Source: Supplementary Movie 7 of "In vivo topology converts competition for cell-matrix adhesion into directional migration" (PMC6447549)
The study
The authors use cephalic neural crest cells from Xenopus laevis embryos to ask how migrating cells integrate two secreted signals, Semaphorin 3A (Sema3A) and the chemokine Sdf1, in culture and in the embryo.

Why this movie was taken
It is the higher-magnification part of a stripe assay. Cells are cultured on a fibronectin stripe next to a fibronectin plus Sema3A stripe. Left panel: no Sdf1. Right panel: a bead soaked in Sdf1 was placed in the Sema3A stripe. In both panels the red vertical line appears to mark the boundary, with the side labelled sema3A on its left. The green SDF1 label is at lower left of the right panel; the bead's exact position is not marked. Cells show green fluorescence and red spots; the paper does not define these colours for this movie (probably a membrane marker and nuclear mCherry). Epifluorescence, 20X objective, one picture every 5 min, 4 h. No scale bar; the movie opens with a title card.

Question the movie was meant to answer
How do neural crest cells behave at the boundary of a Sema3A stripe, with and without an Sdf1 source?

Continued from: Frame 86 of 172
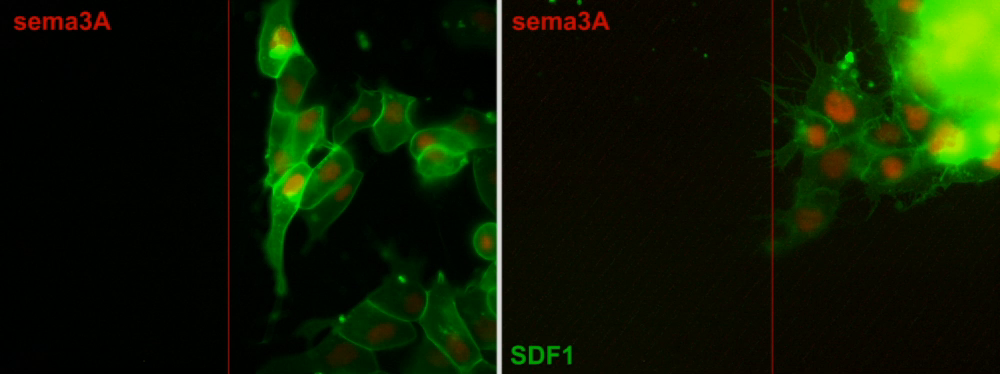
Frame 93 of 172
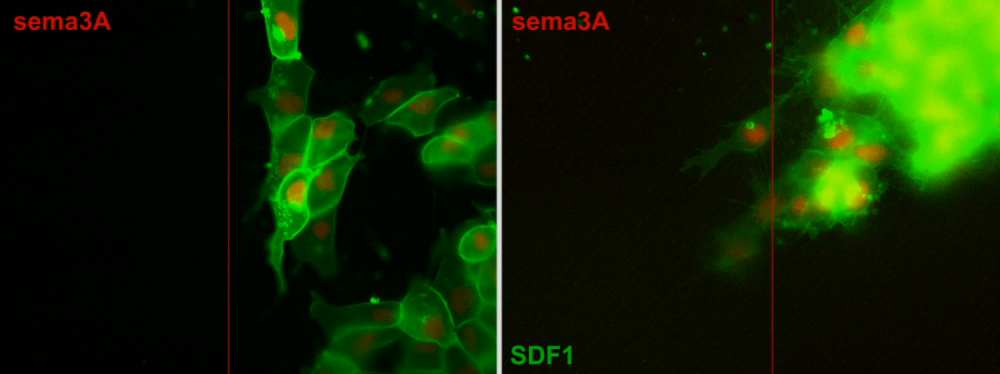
With Sdf1, the crest's front splits as two cells cross the drawn line close together and then diverge. On this replay, both cross in the middle of the interval, the lower one a frame ahead. The upper cell parts quickly from the large-nucleus cell, which barely moves toward the line, and then stalls. Its branched lamella narrows to a single process whose tip holds, while its nucleus shifts back toward the tail that earlier reached to the explant. Rear adhesion, or weak grip on Sema3A, is probably already overcoming its front, which would explain the retreat seen on the first pass.

The lower cell keeps moving down toward the Sdf1 label, with a follower's nucleus reaching the line. Its outline turns round and blurred while its neighbours stay sharper, so it is probably lifting off the substrate rather than leading by a firm lamella. The thick pair travels steadily behind as a cleft separates it from the explant, so continuous pushing is unlikely. Followers and contacts, along with Sdf1, may keep this route open even though its first cell grips poorly.

Without Sdf1, the front cells close their hole and a nucleus emerges below, but none crosses.

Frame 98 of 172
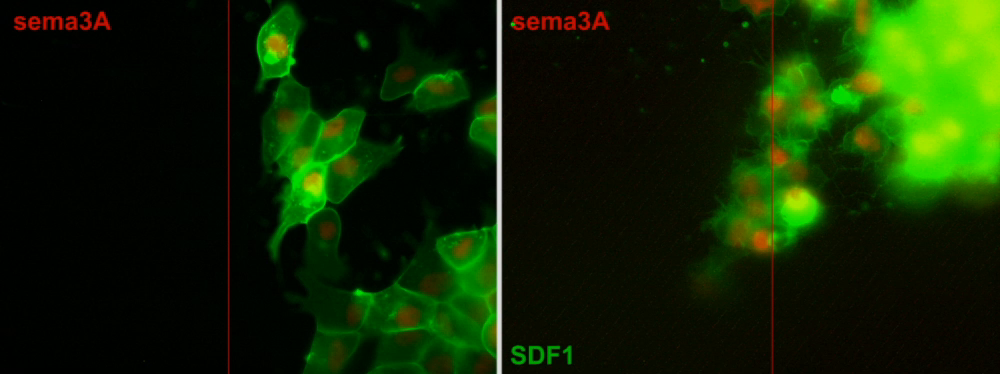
With Sdf1, the crest's isolated cell withdraws while its connected neighbours advance. On this replay, the pioneer's nucleus slips back to the line while its thin process still points outward; the process disappears one frame later as the cell rejoins the rim. After the earlier narrowing of its lamella, this body-first retreat fits rear contraction and adhesion pulling it off a weakly gripping front.

The lower stream accelerates at the end. One nucleus crosses first, and a granule-bearing cell follows to the line. That cell comes from the thick pair and visibly flattens, so it is crawling, while its partner stays rounded and probably relies on neighbours. The large-nucleus cell falls back toward the explant, leaving threads across a widening gap. Sdf1–Cxcr4 signalling probably works best alongside cell contacts, although dispersal remains possible; in other work Sdf1 stabilises protrusions strongly in groups of crest cells and only slightly in single cells (PMC2913244).

Without Sdf1, a front protrusion reaches out over about three frames until its tip just crosses the line, then withdraws. A cell behind it stretches into the lower cluster instead.

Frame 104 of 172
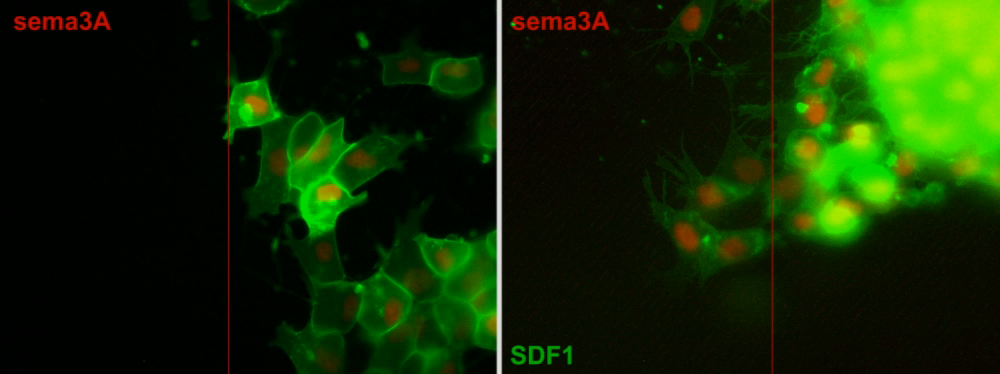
With Sdf1, the crest's front separates from the bulk behind it while holding ground past the drawn line. The granule-bearing leader crosses in one quick step, then advances more slowly, straight across. By the end, four flattened cells lie beyond the line with long spiky processes. Meanwhile the thick partner and several upper rim cells move back toward the explant, and more rounded cells emerge to join the thick one. These opposite movements rule out a field shift and argue against pushing from the rear; the front's own traction, probably sustained by Sdf1–Cxcr4–Rac signalling, is likelier.

A separate upper cell also advances steadily, although it appears to lack close neighbours. I therefore overstated how much persistence depends on cell contacts.

Without Sdf1, the top cell elongates down the fibronectin, sends a thin process well past the line for about two frames, then loses it and shortens into a compact body at the line, its nucleus still inside. The front cluster's stalk retracts partway through. The crest moves readily and can reach onto Sema3A, but it still fails to build a sustained leading edge there.

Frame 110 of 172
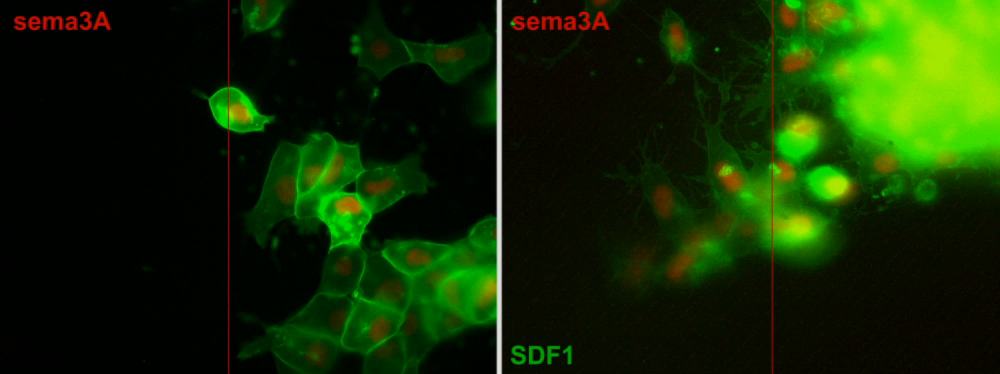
With Sdf1, the crest's advance proves to be a relay of separately moving cells. The granule-bearing rim cell crosses in one steady run, its lamella first spread over the line. Its nucleus then slides down toward the Sdf1 label while a long process stays extended upward, so my earlier "lamella ahead" holds only at entry. A similar cell reaches the line from beneath the thick cells. Farther ahead, one front cell advances steadily; lower down, another apparently overtakes the former leader, while a third slips back to the line before moving out again. A second upper cell follows the first, which leaves view. Rounded cells separate from a nearly stationary explant, so individual traction, probably sustained by Sdf1–Cxcr4–Rac, explains this better than pushing.

Without Sdf1, the boundary cell extends a process, loses it as its body rounds and reaches the line, then regrows a short one as its nucleus slips back. Retreat despite protrusion suggests weak adhesion, so edge loss need not always come first.

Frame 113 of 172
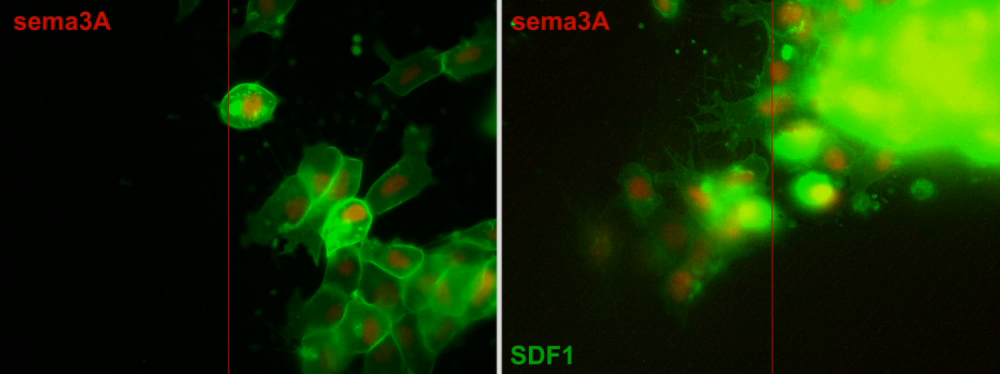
With Sdf1, the crest's relay closes into a compact cluster past the drawn line. The second granule-bearing cell crosses first; a thick, rounded cell follows at a steady pace, then slows and shifts up against the granule-bearing pair. The first of that pair loses its long upward process before its body thickens into the group, so contact and contraction, rather than a leading lamella, probably gather these cells. Ahead of them, two cells still move outward and a third moves down toward the Sdf1 label. Rim cells slide down to the line behind a branched lamella as the explant edge advances, so Sdf1–Cxcr4–Rac traction and crowding probably act together. The upper cell I earlier called suddenly absent is in fact migrating out of view.

Without Sdf1, the boundary cell loses its outward process, its nucleus moves back and it rounds up. A cluster cell elongates away from the line, while the top cell spreads a small lamella out to the line as it moves down, so fresh probing of Sema3A continues.

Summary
Xenopus cephalic crest cells migrate by Rac-driven protrusion and integrin adhesion while neighbour contacts hold the group together. From other work, Sema3A lowers Rac1 activity and collapses protrusions (PMC8714065), and Sdf1 raises Rac1 at free edges and stabilises protrusions, most strongly in groups (PMC2913244). Times use 5 min per frame from frame 2; the stated 4 h would make them about 15% shorter. The same recording restarts at frame 58, so later frames are not a new experiment.

Without Sdf1, crest starts as a loose sheet beside the boundary. Its protrusions repeatedly cross and withdraw, and around 3.9–4.7 h one cell straddles the line but stays compact. Cells keep moving and divide behind the boundary.

With Sdf1, a thick explant first spreads onto fibronectin. Many rim cells round up together at about 1.8 h and respread by 2 h, and the field is repositioned at about 2.3 h (frame 30). Nuclei pass the line from about 2.7 h (frame 34). The lone pioneer retreats and the other first crosser blurs, but by the end a relay of cells has put about ten nuclei beyond the line.

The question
The movie answers it partly. Without Sdf1, most crest stops or turns back at Sema3A while staying motile (frames 5, 11, 24, 40, 45–46, 54). Exclusion is not absolute: one cell lies on Sema3A at the start, and a protrusion crosses again at the end (frame 57). With Sdf1, cells cross repeatedly and several stay beyond the line (frames 37–57; replayed at 93–113). The field jump ran mostly along the boundary and otherwise away from it, so it did not create these crossings. This supports Sdf1 counteracting Sema3A. In the companion low-magnification stripe movies, explants enter Sema3A near Sdf1 beads, while with PBS beads or none only scattered cells do.

Attraction toward the bead is less clear here, because travel mixes straight and slanted paths and the bead is not marked. Another movie of the study shows more dispersal on Sema3A when Sdf1 is simply in solution, so permission to spread could explain crossing without chemotaxis. Different starting densities, crowding and free space limit the comparison, and there is one field per condition.

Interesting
1. Crossing first does not mean staying. The pioneer's body slips back while its process persists (frame 98), and the other first crosser rounds out of focus and is passed by the group (frames 34–48). Without Sdf1, a nucleus also recoils while its spike still reaches out (frames 71–75). Weak grip on Sema3A may limit early crossers, and neighbours may help later ones, although one upper cell advances alone. Confidence is low to moderate, since few cells were seen. Confocal stacks with paxillin imaging and traction force microscopy, comparing single and grouped cells, would test it.

2. Thick, rounded cells with little visible lamella travel with the flattened front (frames 42, 57, 113). Neighbours may carry them, as they pull along crest cells that have lost their protrusions or are dividing (PMC2913244), though blur could hide their lamellae and one such cell later flattened. Confidence is low. Confocal imaging, mosaic Cxcr4 knockdown and blocking N-cadherin contacts would test it.

3. Rim cells round up together in one step, then respread within about two frames while many contacts persist (frames 24–26, 80–82); the culture without Sdf1 does not. Cadherin contacts may tolerate a brief loss of spreading. The event is clear, but its cause is uncertain and probably a disturbance of that culture. Brief, reversible cooling or Rac inhibition, with cadherin imaging, would test it.

